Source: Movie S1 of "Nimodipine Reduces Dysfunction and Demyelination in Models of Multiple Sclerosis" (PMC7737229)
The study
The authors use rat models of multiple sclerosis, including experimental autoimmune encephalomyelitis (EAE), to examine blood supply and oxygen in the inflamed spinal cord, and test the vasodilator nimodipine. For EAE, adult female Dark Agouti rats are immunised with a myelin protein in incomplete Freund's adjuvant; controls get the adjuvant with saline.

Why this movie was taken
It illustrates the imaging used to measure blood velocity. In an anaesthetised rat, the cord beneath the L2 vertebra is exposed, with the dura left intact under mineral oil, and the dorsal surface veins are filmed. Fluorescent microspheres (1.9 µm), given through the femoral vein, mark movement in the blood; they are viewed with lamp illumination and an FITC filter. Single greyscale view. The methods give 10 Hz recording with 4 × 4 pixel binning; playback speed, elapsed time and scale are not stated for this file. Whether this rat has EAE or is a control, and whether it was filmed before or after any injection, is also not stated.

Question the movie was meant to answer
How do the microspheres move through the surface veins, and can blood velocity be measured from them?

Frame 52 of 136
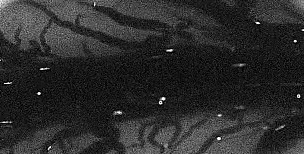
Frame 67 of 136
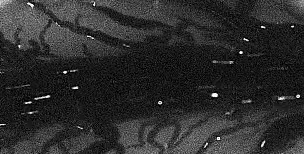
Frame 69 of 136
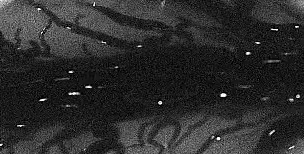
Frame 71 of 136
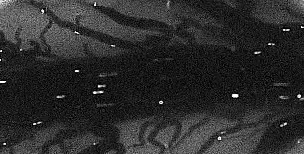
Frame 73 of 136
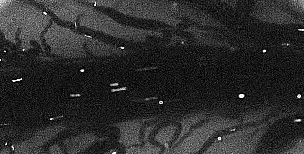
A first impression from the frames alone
Streaks switch long to short between neighbouring frames, which may be an under-sampled heartbeat the earlier notes dismissed too quickly. Many beads change streak length together. They are short at 69, long at 70 and short at 71; long at 73 and shorter at 74; long at 132 and shorter at 133. The slow near-side bead is elongated at 51 and 70 but compact at 52, 69 and 71. The notes argued against a venous pulse because advance between frames stays nearly constant. Centre-to-centre advance averages half of each neighbouring exposure, so a pulse lasting about two frames would change streak length while nearly cancelling in advance. The slow bead also fits: its advances into and out of frame 70 both look larger than those before and after. Anaesthetised rat heart rates are commonly several beats per second, close to the limit a 10 Hz recording can resolve. Venous pulsation would bear on compliance and outflow in the cord. Uneven frame timing or frame blending remains a serious rival.

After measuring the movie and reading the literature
Heartbeat hidden in spinal vein bead streaks
In one film of a rat's spinal cord vein, 30 of 31 tracked beads sped up and slowed down to a shared rhythm that a 10-frames-per-second camera disguises, and that fits a heartbeat of about 356 beats per minute, although no ECG was available to prove it.

Two tests that would settle the cause, an ECG and camera timestamps, do not exist for this file. What follows is one movie of one rat.

Beads carried in the blood smear into streaks during each exposure. Streak length nearly equals advance per frame, so each streak is a velocity reading. Lengths of different beads rise and fall together (pair correlation 0.35; null maximum 0.16) at one narrow frequency, 0.407 cycles per frame, with similar phase in fast and slow beads and throughout the movie. With the rhythm defined only by other beads, 30 of 31 tracks follow it, and 38 of 40 when the slowest are added. A sine fitted to the first half predicts the second (r = 0.45). The reader's named frames hold for 31 of 38 streaks; frame 51 does not (2 of 5). The rhythm explains only 26% of single-streak variance.

The change in pixels grows with bead speed (r = 0.81), as flow should and a shaking picture should not. Varying exposure would change tissue brightness, which stays within 0.1-0.2% at this frequency. Frames are not duplicated or visibly blended. Breathing moves the cord at about 1.1 Hz, not at the line's frequency.

At 10 Hz the line may be 4.07 or 5.93 Hz. Simulated streaks give a strongly positive relation of advance to length for the first and a negative one for the second at every exposure and brightness tried; jitter gives none. The movie's relation is negative (p = 0.0025; intervals). This test is weaker than the first: advance alone shows no clear line, only 22 of 31 tracks are negative individually, the fastest beads alone do not exclude zero, and the sign depends on simulated intensity effects. I favour 5.93 Hz, 356 per minute. Rats at 2.0-2.5% isoflurane have been recorded at 350 +/- 30; this preparation used 2%. The paper's echo rates are higher, under lighter anaesthesia.

All six source figures were opened. Only Figure 4 shows this experiment, and it plots mean velocity. Cardiac pulsation is known in mouse and human cortical veins; the nearest spinal paper opened reports speed, with no pulsatility in the passages read. This is a new case of a known kind. The inferred 40-50% swing may be large, but disease dependence is untested. The original 10 Hz recordings could be re-analysed across groups; faster filming with an ECG would decide.

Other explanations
1) Uneven exposure or frame timing. For: would change all beads together, and 9 of 31 tracks lack the negative advance relation. Against: with abutting exposures a 12% exposure change would change tissue brightness similarly, but that varies 0.1-0.2% at this frequency; jitter gives a zero advance ratio, observed p = 0.0025 against zero. About 3%, unless frames were brightness-normalised one by one. 2) Blended, duplicated or compressed frames. For: a 12-frame compression cycle is visible. Against: adjacent-frame noise correlation averages 0.10, no duplicates, no link between common-mode length and noise variance (r = 0.00); a 12-frame cycle has no harmonic at 0.407. About 1%. 3) Breathing or cord movement. For: static beads and tissue move at 0.110 cycles/frame (about 1.1 Hz, 0.5-0.7 px in beads). Against: 0.06 px or less at 0.407, while the effect reaches 2.2 px and scales with speed. About 2%. 4) Tumbling, wall contact or measurement error: explains most single-streak variance but not the phase shared by 30 of 31 tracks. Under 1% for the shared part. 5) Another rhythm, such as vasomotion: too slow for 4-6 Hz. About 3%.

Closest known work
Nearest opened: PMC12822393, mouse cortex by laser speckle; flow pulsatility index about 0.12 in small and 0.09 in large veins awake, raised about 1.5-1.9 fold in veins by isoflurane or ketamine-xylazine anaesthesia. Same: heartbeat in small CNS veins, stronger under anaesthesia. Differs: brain, mouse, speckle. PMC7214844 (opened): 116 of 146 human cortical veins pulsatile at 7T MRI. PMC11014502 (opened): flow speed in mouse spinal venules near the dorsal spinal vein; the passages returned report no venous pulsatility. PMC13314521 (opened): rat heart rate under isoflurane. PMC3330793 (Santisakultarm 2012; could not be opened): its title, seen in a check, reports cardiac- and respiration-dependent pulsatile flow in mouse cortical vessels. PMC8822685 and PMC11520187: search openings only, on spinal CSF. Left as new: a heart-rate-like velocity modulation in a rat dorsal spinal surface vein, recovered from bead streaks despite aliasing.

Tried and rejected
Rejected: exposure jitter, blending and compression, breathing motion, 4.07 Hz as the true rate. Not used: intensity asymmetry within streaks, about 0.05 in quadrature and barely above zero. Sought and not found: a breathing-rate line in flow (0.02-0.03, at noise). Phase along the vein varies by about 36 deg without order (157, 121, 151 deg), so neither a wave delay nor exact synchrony along the vein is claimed. Simulations used known bead positions rather than the full tracker. Tissue registration failed in a check and was redone in a check.

